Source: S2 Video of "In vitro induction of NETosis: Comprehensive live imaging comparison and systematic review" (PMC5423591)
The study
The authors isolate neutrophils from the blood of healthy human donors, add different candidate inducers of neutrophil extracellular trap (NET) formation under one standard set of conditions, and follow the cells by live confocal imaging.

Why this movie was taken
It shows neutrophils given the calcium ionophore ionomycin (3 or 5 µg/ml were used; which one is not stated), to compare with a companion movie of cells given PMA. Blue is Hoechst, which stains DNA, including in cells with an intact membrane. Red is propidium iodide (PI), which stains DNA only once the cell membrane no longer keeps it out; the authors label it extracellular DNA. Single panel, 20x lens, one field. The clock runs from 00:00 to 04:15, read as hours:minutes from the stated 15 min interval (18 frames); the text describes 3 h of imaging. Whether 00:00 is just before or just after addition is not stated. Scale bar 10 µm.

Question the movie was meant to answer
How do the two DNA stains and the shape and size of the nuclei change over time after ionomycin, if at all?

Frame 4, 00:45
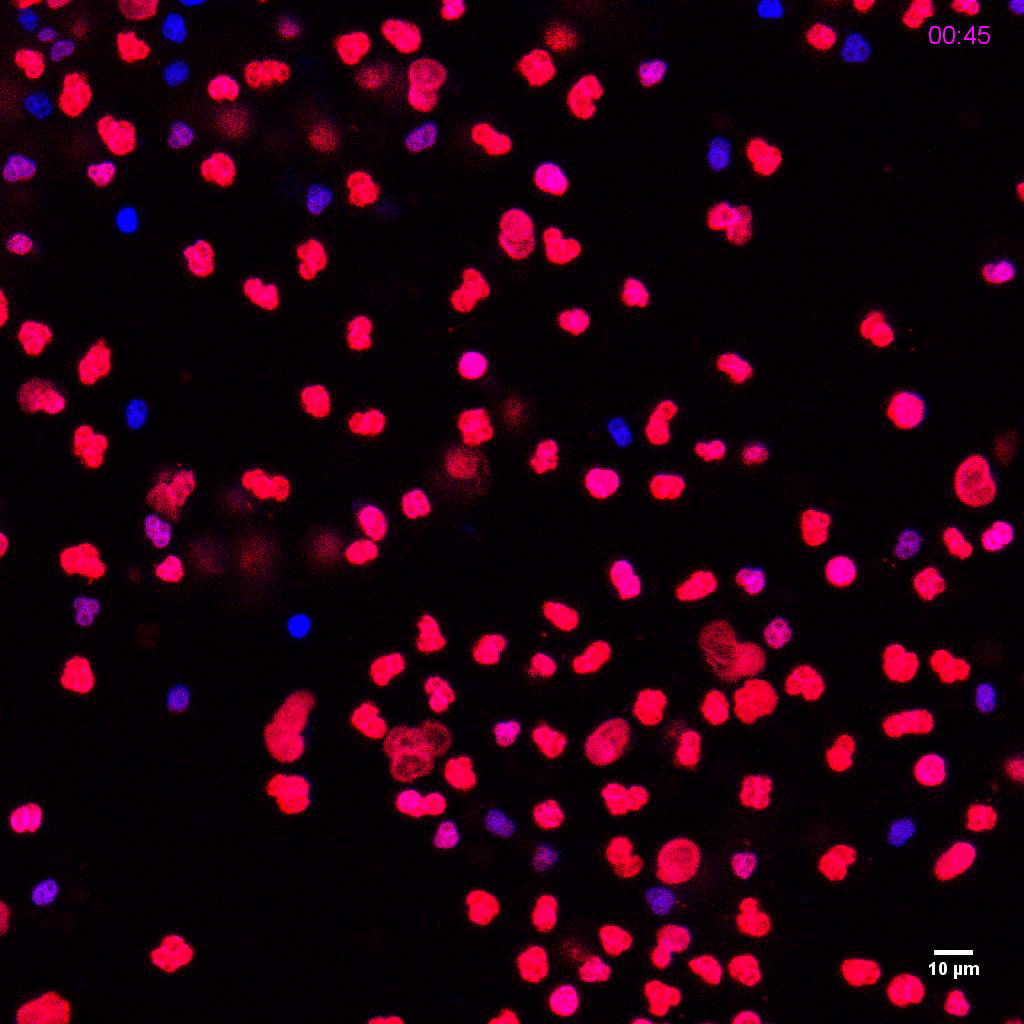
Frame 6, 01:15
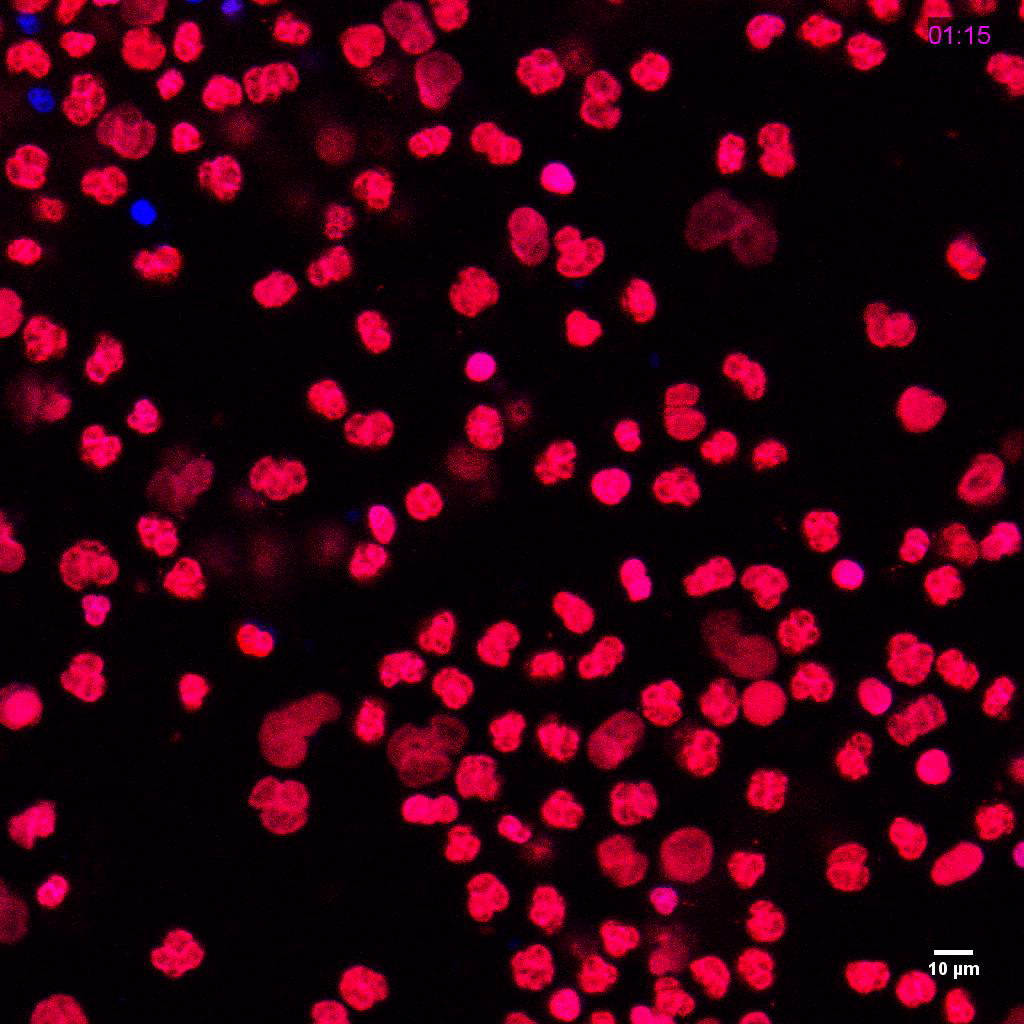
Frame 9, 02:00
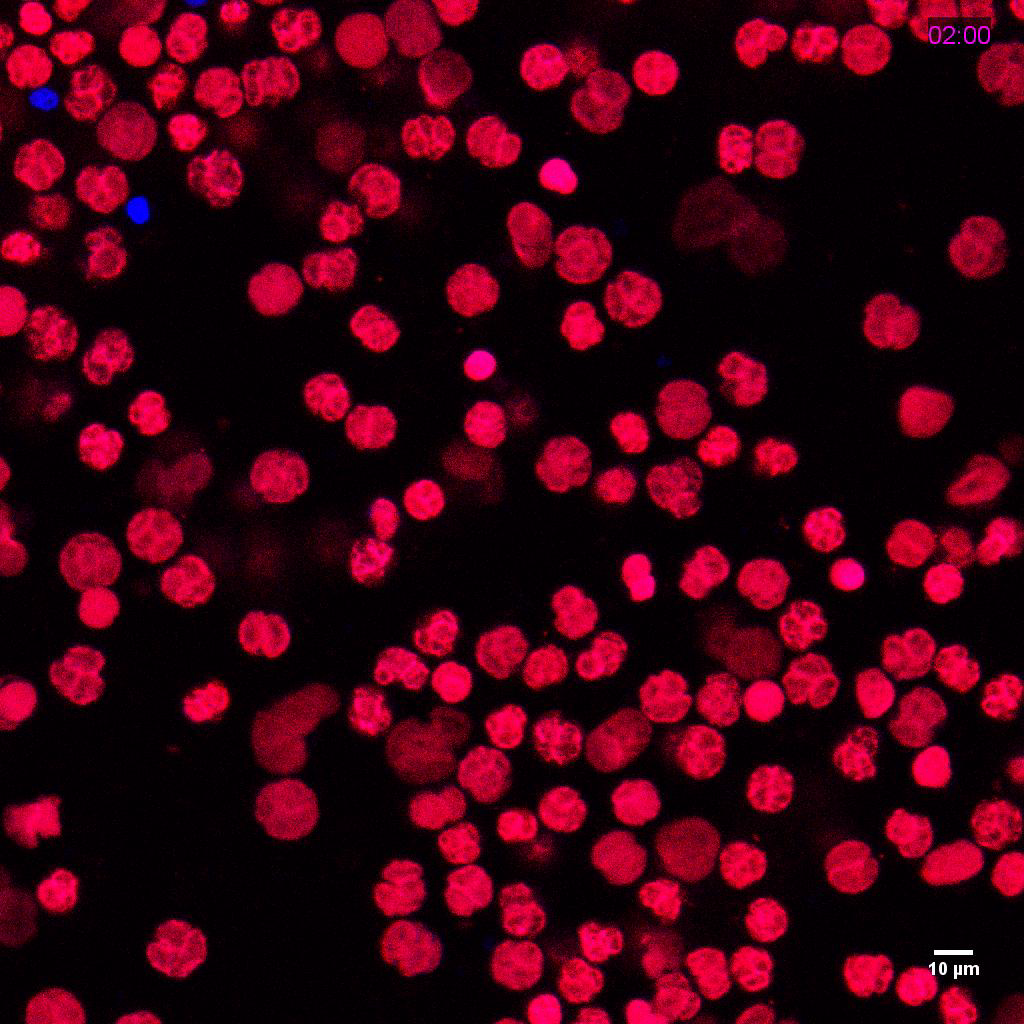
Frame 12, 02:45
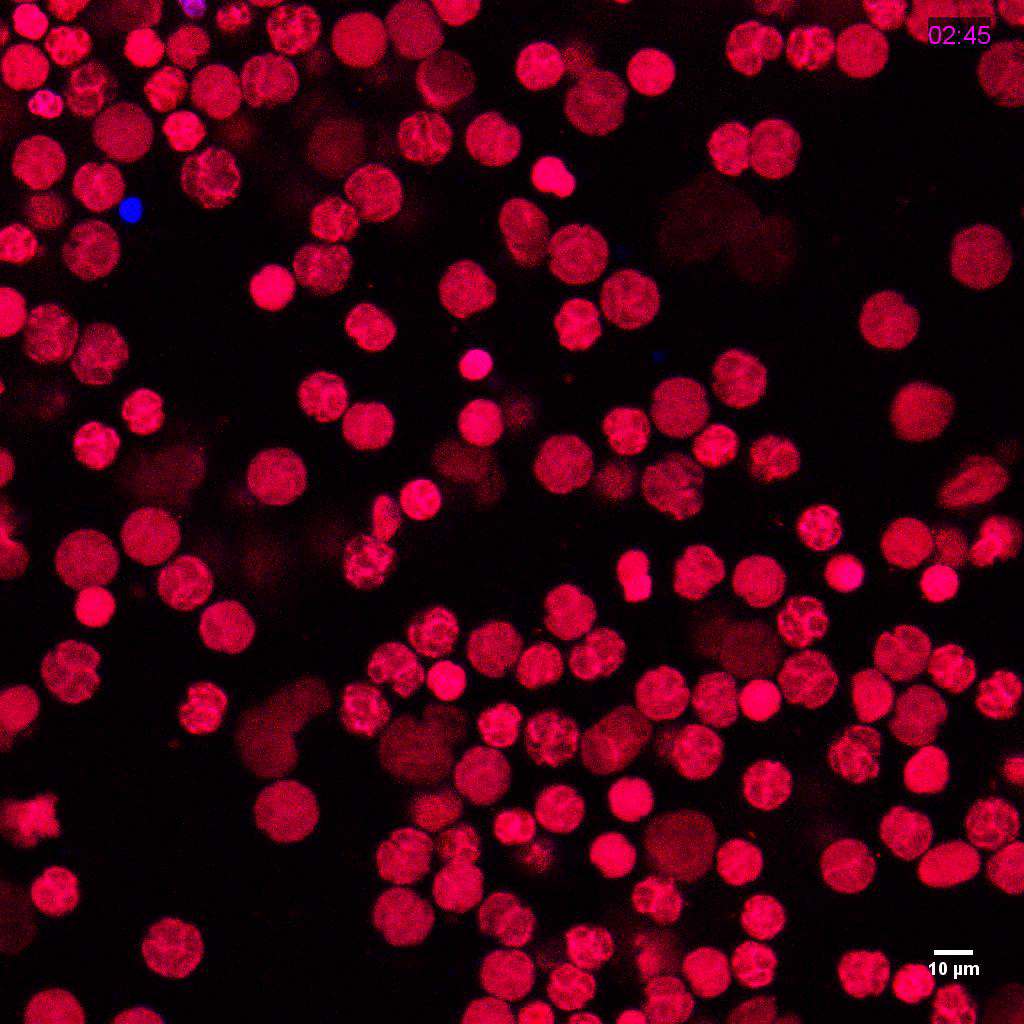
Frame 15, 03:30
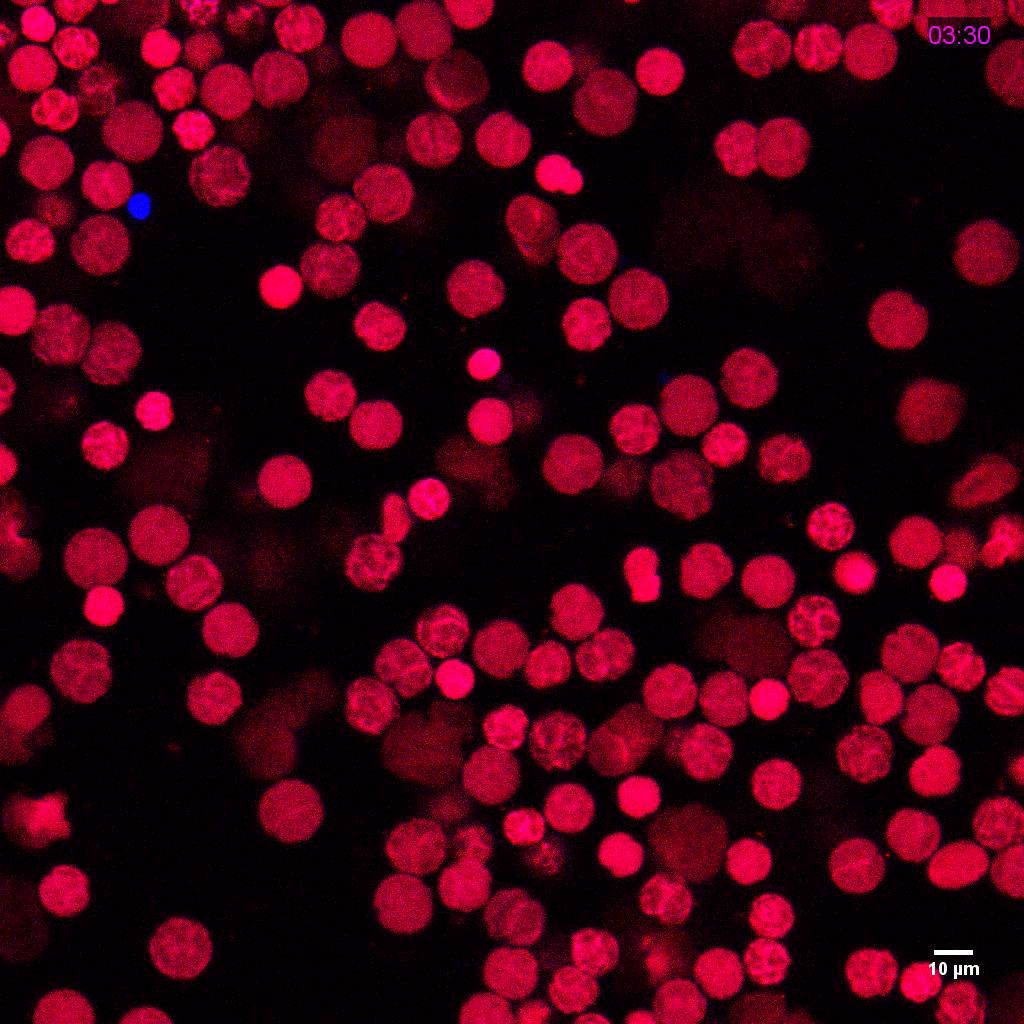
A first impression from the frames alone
Swollen nuclei reverse: smooth discs contract, brighten with PI and then stay compact. Seen: after rounding and swelling, a minority of nuclei shrink and brighten. Two close neighbours do so between about 02:00 and 02:45, and another brightens by about 02:15. The notes record 13.5 to 12 µm with most total PI retained, and about half a dozen of 101 tracked nuclei. The step takes one to three frames, then the nucleus holds its new size for an hour or more while neighbours stay dim and wide. Established: decondensed chromatin is a charged gel whose volume depends on ions, histone charge and confinement. Inference: this resembles a one-way switch, such as envelope or lamina failure that releases swelling pressure, or a late influx of divalent ions that collapses the gel. The usual NETosis scheme of continuous expansion does not predict it.

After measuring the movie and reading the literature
Some swollen dying neutrophil nuclei shrink again
In one field of ionomycin-treated human neutrophils, 9 of 123 tracked nuclei swelled and then drew in by about 10-36% of their outline area while their DNA stain grew brighter, whereas most of the others stayed large and dim; whether their volume fell could not be measured.

One test that matters could not be run. The movie has a single plane, so the volume of a nucleus is unknown, and 'shrinks' below means its outline.

Ionomycin makes nearly every neutrophil in this field let in propidium iodide. The lobed nuclei then swell into smooth discs; 91 that never contract reach a median of 2331 px², about 14 µm across. A few go the other way. An automatic test flagged 10 of 122 tracked nuclei; by eye eight hold up, and one more that the linker missed makes 9 of 123. Seven lose at least 15% of their area. A control test flagged four poor tracks, so weak single cases are not secure.

The clearest is one of two close neighbours: 2161 px² at frame 8, 1472 at frame 12, then about 1420 for 90 minutes. The other falls from 1667 to 1370 between frames 9 and 14 and holds for an hour. An isolated nucleus falls from 2579 to 1600 and is still shrinking when the movie ends. Hoechst, which does not saturate, grows brighter, while its sum stays with that of other nuclei. Edges stay sharp and neighbours do not change, so focus is not the cause.

The first reader's account needs correcting: the change takes an hour or more, is partial, and in two nuclei begins before the texture is smooth. Most contractors were also smaller than average at their peak. The PMA movie has one example by eye, whose measured timing differs between two outlines. Unstimulated cells could not be checked.

The cause is untested. Contraction of the chromatin gel fits, and isolated nuclei do re-contract with salt. But summed Hoechst hardly depends on area across 64 nuclei, as if the section gathers most of the depth. A flattened nucleus rounding up at constant volume would then give the same numbers. I put volume loss at 50% and rounding at 40%. Envelope failure and ion influx remain guesses.

The source paper describes slow leakage and plots counts; its text, Figs 2 and 5, Table 3 and S1 File do not mention shrinkage. The nearest paper opened follows swelling, rounding and then rupture; what is left as new is a late fall in area of nuclei already permeable, kept for an hour or more in four. A second describes fixed cells that shrank after release, and one central paper could not be opened. Z-stacks through the change, with a lamin label, would decide it.

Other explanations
1. Flattened nucleus rounding up at constant volume, about 40%. For: conserved summed Hoechst; sum independent of area; cells retract, round and gain height in NETosis (PMC6138659). Against: these nuclei are often already round discs and PI-positive. Needs z-stacks.
2. Squeezing by growing neighbours, about 5%. For: L lies beside a very large spreading nucleus; contractors somewhat closer together than chance (122 vs 176 px, p = 0.04), but that test used 11 nuclei including two now dropped and L added by hand. Against: 94 has clear space around it.
3. Loss of DNA from the rim, under 3%. Against: sum kept in L, U, 94, 79. Not tested well in 27, 145, 149, 105, where the seed-grown mask merged with neighbours.
4. Focus change, under 2%. Against: checks.
5. Segmentation or saturation: explains 29, 22 and tracks 148, 45 and 175; not the nine, most of them seen in unsaturated Hoechst.
6. General rise in dye: explains part of the brightening in 27, 145, 149 (sum up 1.28-1.37), not the area loss. Nucleus 26 brightens at nearly constant area, so brightening alone is not evidence of contraction.

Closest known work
Nearest opened: PMC6138659 (Neubert 2018). Live chromatin area with PMA, LPS and calcium ionophore: expansion to a maximum, cell retraction and rounding with height gain, then rupture. Same: swelling and rounding. Left as new: late fall in area of already PI-permeable nuclei, with the small size kept. Its supplementary movies and figures were not seen.
PMC10418979 (opened): fixed cells, A23187 and PMA; at 120-240 min some neutrophils swollen, 'others released extracellular material and shrank'. Same: late divergence in size. Differs: cells not followed, shrinkage tied to release, chromatin volume said to rise throughout.
PMC8933507 (opened): isolated nuclei swell and re-contract with salt; imposed, not in neutrophils.
PMC10626426 (opened): ionomycin gives compact NET-like structures, fixed.
PMC7366688 (opened by keyword): ionomycin live imaging, no shrinkage found.
PMC7132277 (Thiam 2020): not available, a real gap. PMC3694102: not opened.

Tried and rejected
Red-channel sums (PI saturates in up to 57% of pixels in 79). Seed-grown masks for 27, 145, 105 and some frames of 149 merged with neighbours; their watershed tracks were used, and summed Hoechst for them is less secure. Tracks 29 and 22 (one-frame change), and 148, 45, 139, 23 (area loss without matching brightening) were rejected. PMA tracks 74 and 101 were rejected as saturated or badly outlined. Area of 21 fluctuates from frame to frame, though its seed-grown track falls smoothly. PI entry time does not separate contractors from the rest. Contractors mostly peak small: 7 of the 10 flagged nuclei below 1600 px², other nuclei median 2205, so most never swelled as far as their neighbours; 94, L and 21 are the large exceptions. Hoechst profiles could not separate a flattened from a round nucleus.

